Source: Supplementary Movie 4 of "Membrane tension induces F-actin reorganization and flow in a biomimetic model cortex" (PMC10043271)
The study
The authors build a minimal, cell-free actomyosin cortex inside liposomes and test how stresses in the membrane and in the cortex affect each other. Purified actin is assembled into a thin branched layer under the lipid bilayer by Arp2/3, activated by membrane-bound VCA, with cofilin and gelsolin present. Skeletal muscle myosin II filaments are included; they are loaded with the inhibitor blebbistatin, which 488 nm light inactivates during imaging.

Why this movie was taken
Most of the paper concerns liposomes adhering to a coated surface; this one is a non-adherent liposome, prepared at high myosin density, and a companion movie shows low density. Actin is red and myosin is green; overlap looks yellow. There is one panel. The printed clock runs from 0 to 25 s over 6 frames, so about 5 s apart if evenly spaced. Scale bar (yellow) 10 µm. Part of a second rounded object is visible at the lower right of the first frame; the paper does not identify it.

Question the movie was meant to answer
What, if anything, happens to the liposome's shape and to its actin and myosin over time when myosin is active and there is no adhesion?

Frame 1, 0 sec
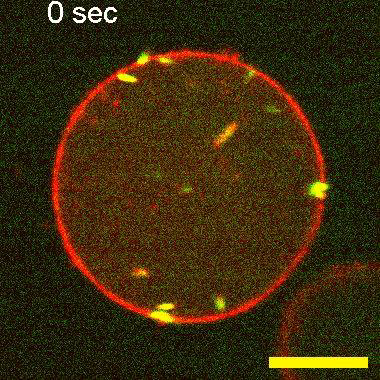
This liposome is a stripped-down cell cortex: a lipid bilayer whose membrane-bound VCA switches on Arp2/3, so branched actin grows as a thin shell just beneath it. Cofilin and gelsolin sever and cap filaments, which should keep the network short and turning over. Skeletal myosin II filaments, with many heads at each end, can crosslink that shell and slide its filaments, but blebbistatin holds the heads in a weakly bound state until 488 nm light inactivates it. Imaging myosin therefore also releases contraction, and with no adhesive surface, only the membrane, the enclosed volume and actin–membrane attachments can oppose it.

At the start the shell appears intact and largely unstressed: actin forms a continuous, fairly even rim around a nearly circular vesicle about 27 µm across, as expected if tension is balanced all round. Myosin is far from uniform. It sits in a few bright clusters on or just inside the rim, with fainter ones in the lumen, and most overlap actin, including a rod about 3 µm long that is probably a small actomyosin bundle. Force would thus start from discrete sites. Whether the motors are already pulling cannot be told from one frame; the dimmer neighbour is probably another liposome.

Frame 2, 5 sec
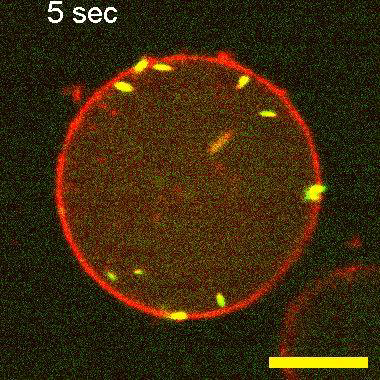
The cortex stays closed but has probably begun to contract. The actin rim moves inward by about 0.4 µm around most of its circumference, taking the vesicle from about 27 to 26 µm across, while its centre hardly moves. Seven myosin clusters on or near the rim also move inward, by 0.3–1.0 µm, so clusters at the top and bottom come about 1 µm closer together. Drift or in-plane turning would preserve those distances, and a change of focal plane would not bring together clusters that remain in view. The neighbour does not narrow. Tilt could foreshorten some spacings, and one pair of frames cannot show that myosin is the cause.

The contraction is shared rather than local: three clusters near the upper left keep their spacing to within about 0.2 µm, as if carried by the shell instead of pulled into one another. The lumen loses no actin haze, so there is no sign yet of a large leak. The luminal rod moves about 1.7 µm and is probably free of the cortex. Two faint upper right clusters brighten and one appears at the lower left, most likely by entering the focal plane. Of the adjacent pair at the bottom, one stays bright, about 1.5 µm along the rim, and only a faint spot remains near its partner's place, which favours loss of focus over fusion.

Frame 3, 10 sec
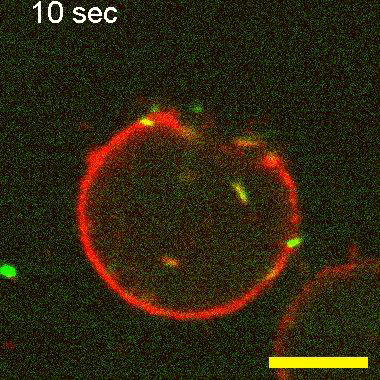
The cortex has now ruptured and the liposome is collapsing. Its actin shell, closed at 5 s, has a gap about 7 µm wide at the upper right, bridged only by faint actin and an actomyosin rod, with thick actin at both edges, as if the torn network recoiled and bunched up. The vesicle has shrunk from about 26 to 21 µm across, its top falling over 5 µm while the bottom stays put. The neighbour is nearly unchanged, so a focus shift is unlikely to explain this.

If it is still roughly spherical, nearly half the volume has gone. Water could hardly cross an intact bilayer that fast, so the membrane, which is not labelled, has probably opened too. About two thirds of the luminal actin haze disappears and the myosin haze fades as well, while the intact rim and the neighbour's lumen stay about as bright. Escape of protein fits this better than bleaching. Small myosin clusters beside the torn edge may be expelled contents, but the brightest one outside lies on the far side, about 7 µm from the rim and almost free of actin, so it may simply have drifted in.

Probably myosin tension tore the shell and squeezed fluid out through a pore; whether cortex or membrane failed first, or light damage helped, is hidden between frames. The inward movement seen at 5 s fits early contraction before this failure.

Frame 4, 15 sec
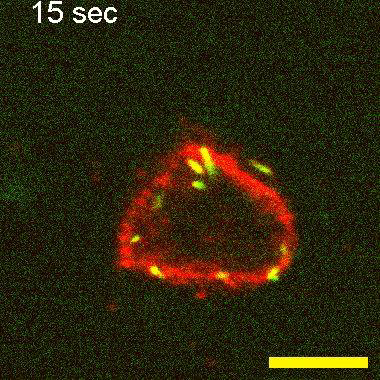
The liposome keeps collapsing, and it now crumples as well as shrinks. The actin outline falls from about 21 µm across to 18 by 15 µm, cutting its cross-section by about 40%, and the near-circle gives way to flattened sides meeting at corners. The neighbour has left the field, so a flow or focus shift may account for some of the apparent shrinkage, but slicing a sphere elsewhere cannot make corners. Internal pressure has probably fallen too low to hold the shell round, leaving uneven cortical tension to shape it.

The actin is thicker along the upper right, where the gap was, and beaded along the left. Thickening fits a network compacting as its perimeter shortens, while beading suggests it is also breaking up. The gap may have been pulled closed or turned out of plane.

More myosin clusters lie on or near the rim, three of them grouped at the upper corner, and a rod lies just outside the upper right actin. The inner clusters fit motors swept inward with contracting actin, though none can be traced individually across this interval.

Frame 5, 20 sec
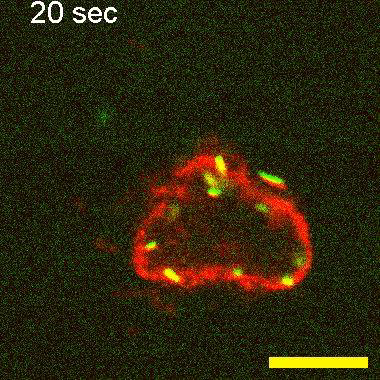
The collapse has slowed sharply, and the cortex is now mostly buckling. The actin shell measures about 18 by 14 µm and its cross-section falls by only about 3%. Most myosin clusters can be matched between frames and share a drift of about 1.7 µm, so the whole liposome has moved. Along the base, three clusters keep their spacing to within about 0.2 µm, so the cortex there is not measurably shortening. The middle one rises while its neighbours sink, and the base dents inward by roughly 0.5–1 µm. The upper right side also bends inward and the top cluster sits nearly 1 µm closer to the base. Inward bends fit a slack, under-pressurised shell buckling under uneven pull.

At the upper left, actin below the top corner is broken into separate pieces, but the left wall beneath it is smoother and rounder than at 15 s. The network is therefore rearranging unevenly rather than simply falling apart. Broken connections, or compacted actin resisting further sliding, could explain the slowdown; the frames cannot separate them. The slight actin–myosin offset in some clusters may come from motion between channel scans.

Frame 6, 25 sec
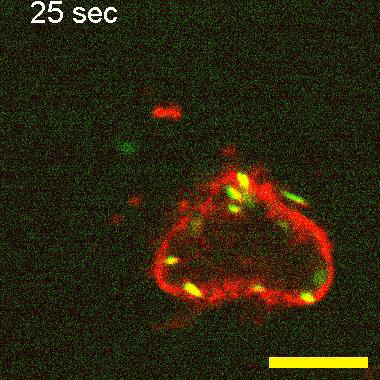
The collapse has stalled, leaving a compact actomyosin remnant. Its actin outline keeps its 18 by 14 µm span and dented base, while the myosin clusters on and inside it drift together by about 2.7 µm. With that drift removed, they hold their relative positions to within about 0.3 µm, so the motors produce no measurable net contraction here. They remain on the actin, probably acting as crosslinks or pulling against a network too compacted or too disconnected to shorten.

The upper left cortex stays broken but does not clearly fragment further: its pieces shift and its actin signal falls slightly more than elsewhere, a change that slight tilt could also give. The myosin rod outside the upper right rim moves with the shell to within about 0.3 µm. The faint cluster farther out, if it is the same one, moves about 4 µm in roughly the same direction, so the surrounding fluid is probably flowing and carrying the remnant. The rod's closer match suggests it is tethered, perhaps beneath membrane that has separated from actin, though shared flow weakens the case. The newly visible actin fragment beyond the upper left has no traceable origin.

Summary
This liposome is a minimal cell cortex. Membrane-bound VCA activates Arp2/3 to build a thin actin shell under the bilayer, and myosin II can tension it once 488 nm light inactivates blebbistatin. With no adhesion, the membrane, its enclosed fluid and actin–membrane links resist that tension.

At 0 s the shell was closed, round and about 27 µm across, with scattered myosin clusters. By 5 s the rim and the clusters on it had moved inward together, to about 26 µm, which is probably early contraction. By 10 s the actin had a gap about 7 µm wide, the vesicle measured about 21 µm, and luminal haze had largely gone. Myosin tension probably ruptured the cortex and helped expel fluid through an unseen membrane opening. By 15 s the shell had crumpled to about 18 by 15 µm, with thicker, clumpier actin. At 20 s it buckled inward at about 18 by 14 µm, broken at the upper left. By 25 s net contraction had stalled, leaving a drifting actomyosin remnant with clusters still separate.

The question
The movie answers this partly. It clearly shows that this non-adherent liposome loses its round shape: it is closed at 0 and 5 s, ruptured and smaller at 10 s, angular at 15 s, and dented with almost no further shrinkage at 20 and 25 s. Actin goes from a thin, even rim to a thick, patchy one. Myosin clusters end up mostly on or near the smaller shell, several grouped at its top, without merging into one mass.

The cause is less certain. Myosin contraction fits best. In the low-density companion movie, imaged every 30 s, the liposome only shrinks from about 18 to 16 µm over 15 min, staying closed, nearly round and full of actin haze. That supports a role for myosin density and argues against light damage alone, but it is one smaller liposome and its light dose is not stated. There is no myosin-free or unilluminated control, rupture fell between frames, the membrane is unlabelled, and movement through the focal plane affects size estimates.

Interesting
1. The contraction stops before the cortex becomes one aggregate, and clusters hold their spacing to within about 0.3 µm from 20 to 25 s. Compaction may resist sliding, or broken connections may stop force transmission. In related vesicles, a densely branched Arp2/3 cortex is thought to damp contraction (PMC11236970). The stall over 5 s is fairly certain; its cause is not. Laser cutting would test for residual tension, and varying cofilin or gelsolin would test connectivity.

2. The lumen loses about two thirds of its actin haze by 10 s, suggesting a membrane pore large enough for proteins. Bleaching is unlikely, because the neighbour's lumen stays as bright. Some actin haze returns inside the crumpled shell, probably from cortex above and below the plane; myosin haze does not. In an adherent liposome from the same study (Movie 8), DIC contrast drops while the actin rim is still closed, and a hole in the actin shows 30 s later, so the membrane may open first there. A membrane dye plus encapsulated dextrans of several sizes, imaged faster in 3D, would test the order here.

3. A myosin rod outside the upper right actin travels with the shell from 15 to 25 s. It may lie beneath membrane detached from actin, as in a bleb, or be stuck outside. Tethering is likely, though flow carries other outside material the same way; its location is a guess. A membrane label would distinguish these, and stronger actin–membrane anchoring should reduce any detachment.

